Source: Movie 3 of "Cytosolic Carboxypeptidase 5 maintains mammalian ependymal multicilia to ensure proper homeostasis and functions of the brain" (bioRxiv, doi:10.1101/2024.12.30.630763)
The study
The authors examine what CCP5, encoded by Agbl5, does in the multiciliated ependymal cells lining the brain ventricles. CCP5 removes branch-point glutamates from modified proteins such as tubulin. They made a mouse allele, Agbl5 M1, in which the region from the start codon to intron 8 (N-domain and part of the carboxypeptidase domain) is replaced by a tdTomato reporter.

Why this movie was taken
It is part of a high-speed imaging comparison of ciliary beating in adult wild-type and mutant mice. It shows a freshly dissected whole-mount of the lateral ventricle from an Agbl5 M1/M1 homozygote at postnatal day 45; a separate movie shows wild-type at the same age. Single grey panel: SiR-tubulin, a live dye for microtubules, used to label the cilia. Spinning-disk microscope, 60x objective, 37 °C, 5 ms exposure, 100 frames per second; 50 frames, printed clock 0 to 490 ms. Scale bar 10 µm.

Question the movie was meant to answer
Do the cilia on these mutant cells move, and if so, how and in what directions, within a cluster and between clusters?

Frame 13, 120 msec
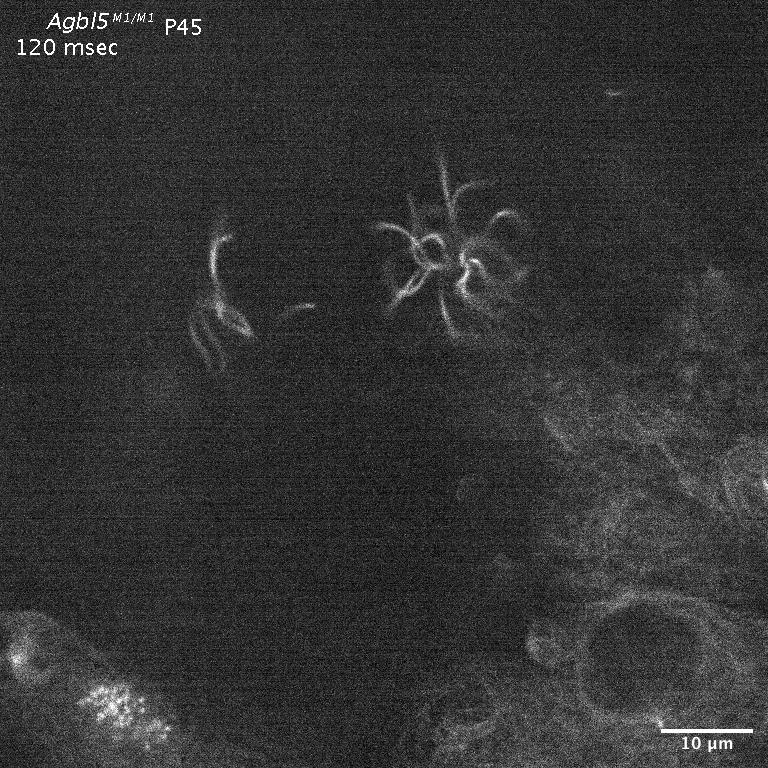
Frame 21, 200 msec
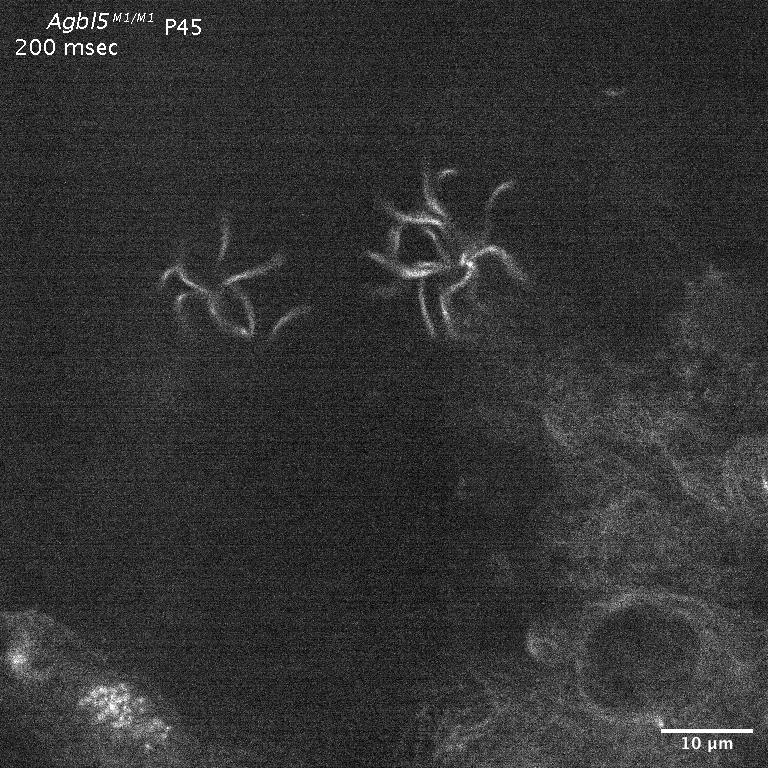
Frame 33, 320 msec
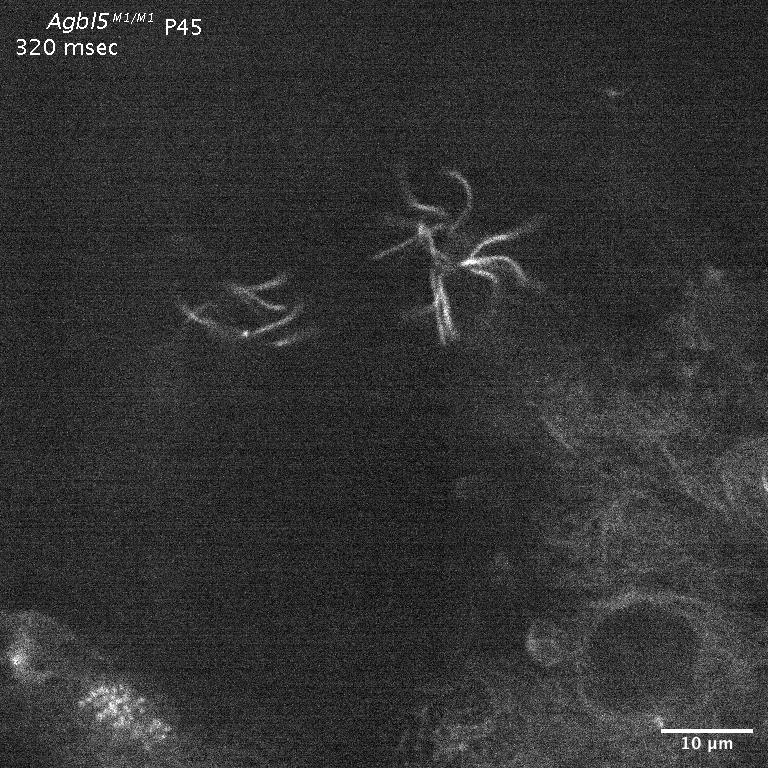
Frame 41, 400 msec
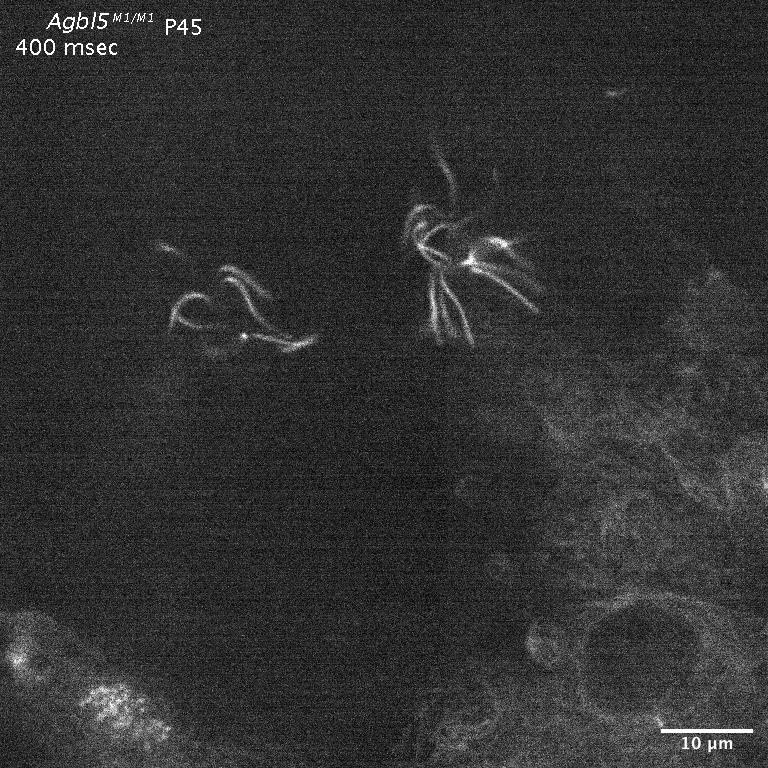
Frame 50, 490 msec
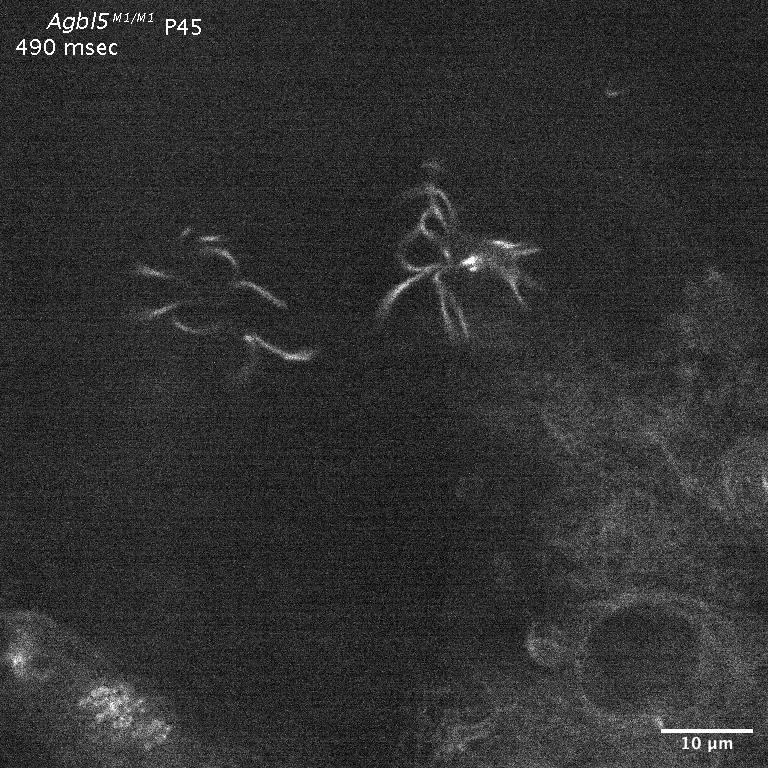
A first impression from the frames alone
Beats look punctuated: cilia sweep, then park at the stroke end. Seen: one fuller-tuft shaft sweeps until it lies beside the immobile axoneme by about 210-220 ms. It stays there until about 400 ms, then starts back. In the sparser tuft, the cilium pivoting on the bright dot sweeps until about 370-390 ms, then barely changes angle to 490 ms while its neighbours reverse. Inference: the low frequency may come partly from delayed switching between opposing dynein sets at the reversal point, not only from slow sliding. That is a more specific defect than 'slow beating'. Identity through the bundle at 300-350 ms is uncertain.

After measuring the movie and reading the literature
Two slow mutant cilia pause before turning back
In one half-second movie of brain-lining cells lacking normal CCP5, two of the four or so slowly beating cilia that could be followed held the outer part of the shaft still for about 0.1 second at the end of a stroke, while a third mainly slowed down and at least one turned round almost at once; the cause is untested.

The cause of the pauses cannot be tested with these movies. There is no slowed wild type, the movie covers about one beat, and the other movies cannot resolve a dwell. What follows is a description of four followed cilia.

Most cilia left on P45 CCP5-mutant ependyma are paralysed, and the rest beat slowly. The first reader proposed that slow beating is punctuated: a cilium sweeps, parks at the end of its stroke, then returns.

Two of four followed cilia show a stop, both in the fuller tuft. Shaft A sweeps at 0.54 px/ms until 220 ms, its distal part is still until about 310 ms, then it drifts about 8 px and leaves at -0.63 px/ms from 380-390 ms. Shaft B, not noted by the reader, arrives at 320-340 ms and holds within 0.33 px from 350 to 460 ms, less than the jitter of the immobile shaft (0.42 px). Shafts overlap at 310-340 ms and identities could be exchanged, but a stop of about 100 ms remains either way. Drift and repeated frames are excluded.

Other measurements go against a general rule. The base of A creeps and that of B rotates during the stop, so the axoneme is not arrested as a whole. In the sparser tuft, the dot cilium slows three- to four-fold and turns 18-19 degrees between 380 and 490 ms, though it is nearly still for about 40-50 ms within that time. A further cilium in the fuller tuft, or two moving together, turns with at most about 30 ms near-stationary.

Late switching between opposing dynein sets is therefore possible but untested. Wild-type and P15 tufts cycle in 4-5 frames, and Movie 2 is nearly motionless. Sweeps are slow too: 112 degrees took about 90 ms, when a whole wild-type cycle takes about 40 ms. Dwell can explain only part of the low frequency (inference).

The plainest reading is the wait between beats that lengthens when cilia beat slowly. Isolated mouse tracheal cilia wait 31 ms on average at high pH and 234 ms at low pH, with no mutation. Contact or out-of-plane bending could also hold the distal shaft still in projection.

The source paper reports low frequency, diverse directions and a largely normal stroke pattern. Figs 3 and 7 and the passages read do not mention or plot a dwell. My searches found no stroke-end dwell in CCP5-deficient ependyma, but this kind of behaviour is known. What is left as new is small: two examples in one mutant tuft.

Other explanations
1) Tip or shaft contact (surface, debris, neighbours), about 20%. For: B's distal part is fixed while its base rotates and the shaft bows; both stops are beside the immobile shaft. Against: B crosses that shaft; A stops about 10 px short of it; no contact is seen.
2) Out-of-plane motion hiding continued movement, about 15%. For: single focal plane; base moves while distal part is still; the dot shifts. Against: the stop of A is sharp, within one or two frames. Length and brightness were not measured.
3) Dynein-switching delay specific to CCP5 loss, about 10%. For: sweep-stop-reverse in A. Against: prompt turns in the same tuft, slow sweeps, no slowed wild type, one movie.
4) Cilia replacing one another as the full explanation, about 5%. Identity is uncertain at 310-340 ms, but a stop survives either assignment.

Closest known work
Nearest: PMC11312401 (opened), isolated mouse tracheal cilia with effective stroke, recovery stroke and interval between beats timed separately; mean interval 234 ms at pH 7.0, 31 ms at pH 8.0. Same: slow mouse cilia wait between beats. Differs: trachea, demembranated, wild type, pH. Left as new: only that two CCP5-mutant ependymal cilia show a similar stop.
PMC10924229 (opened): Kif6 mutant ependymal cells with slow or absent beating; no dwell in passages returned.
PMC7817014 (opened): Cfap53 and Dnah9 mutant ependymal cilia with reduced beat angle; no dwell in passages returned.
PMC3555703 (opened): rat ependymal power and recovery paths; no rest phase in passages returned.
PMC6197291 (opened): tracheal tip tracking; no pause passage found.
PMC6249098 (abstract only): dynein switching. PMC13279043 (abstract only): Chlamydomonas CCP mutants.

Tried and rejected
Frame duplication and stage drift: rejected. First dot plot used a wrong centre (y=348); repeated at y=334 and following the dot. Automatic tracking of the right-base cilium locked onto an immobile shaft; replaced by peak listing. One script failed on syntax. Dwell in wild type was not attempted: 4-5 frames per cycle. Spectra of Movies 2 and 3 not used as beat measures because of a global flicker of about 4 frames. An earlier draft joined two tracks into one 152 degree sweep and said the dot cilium never stops; both are corrected.

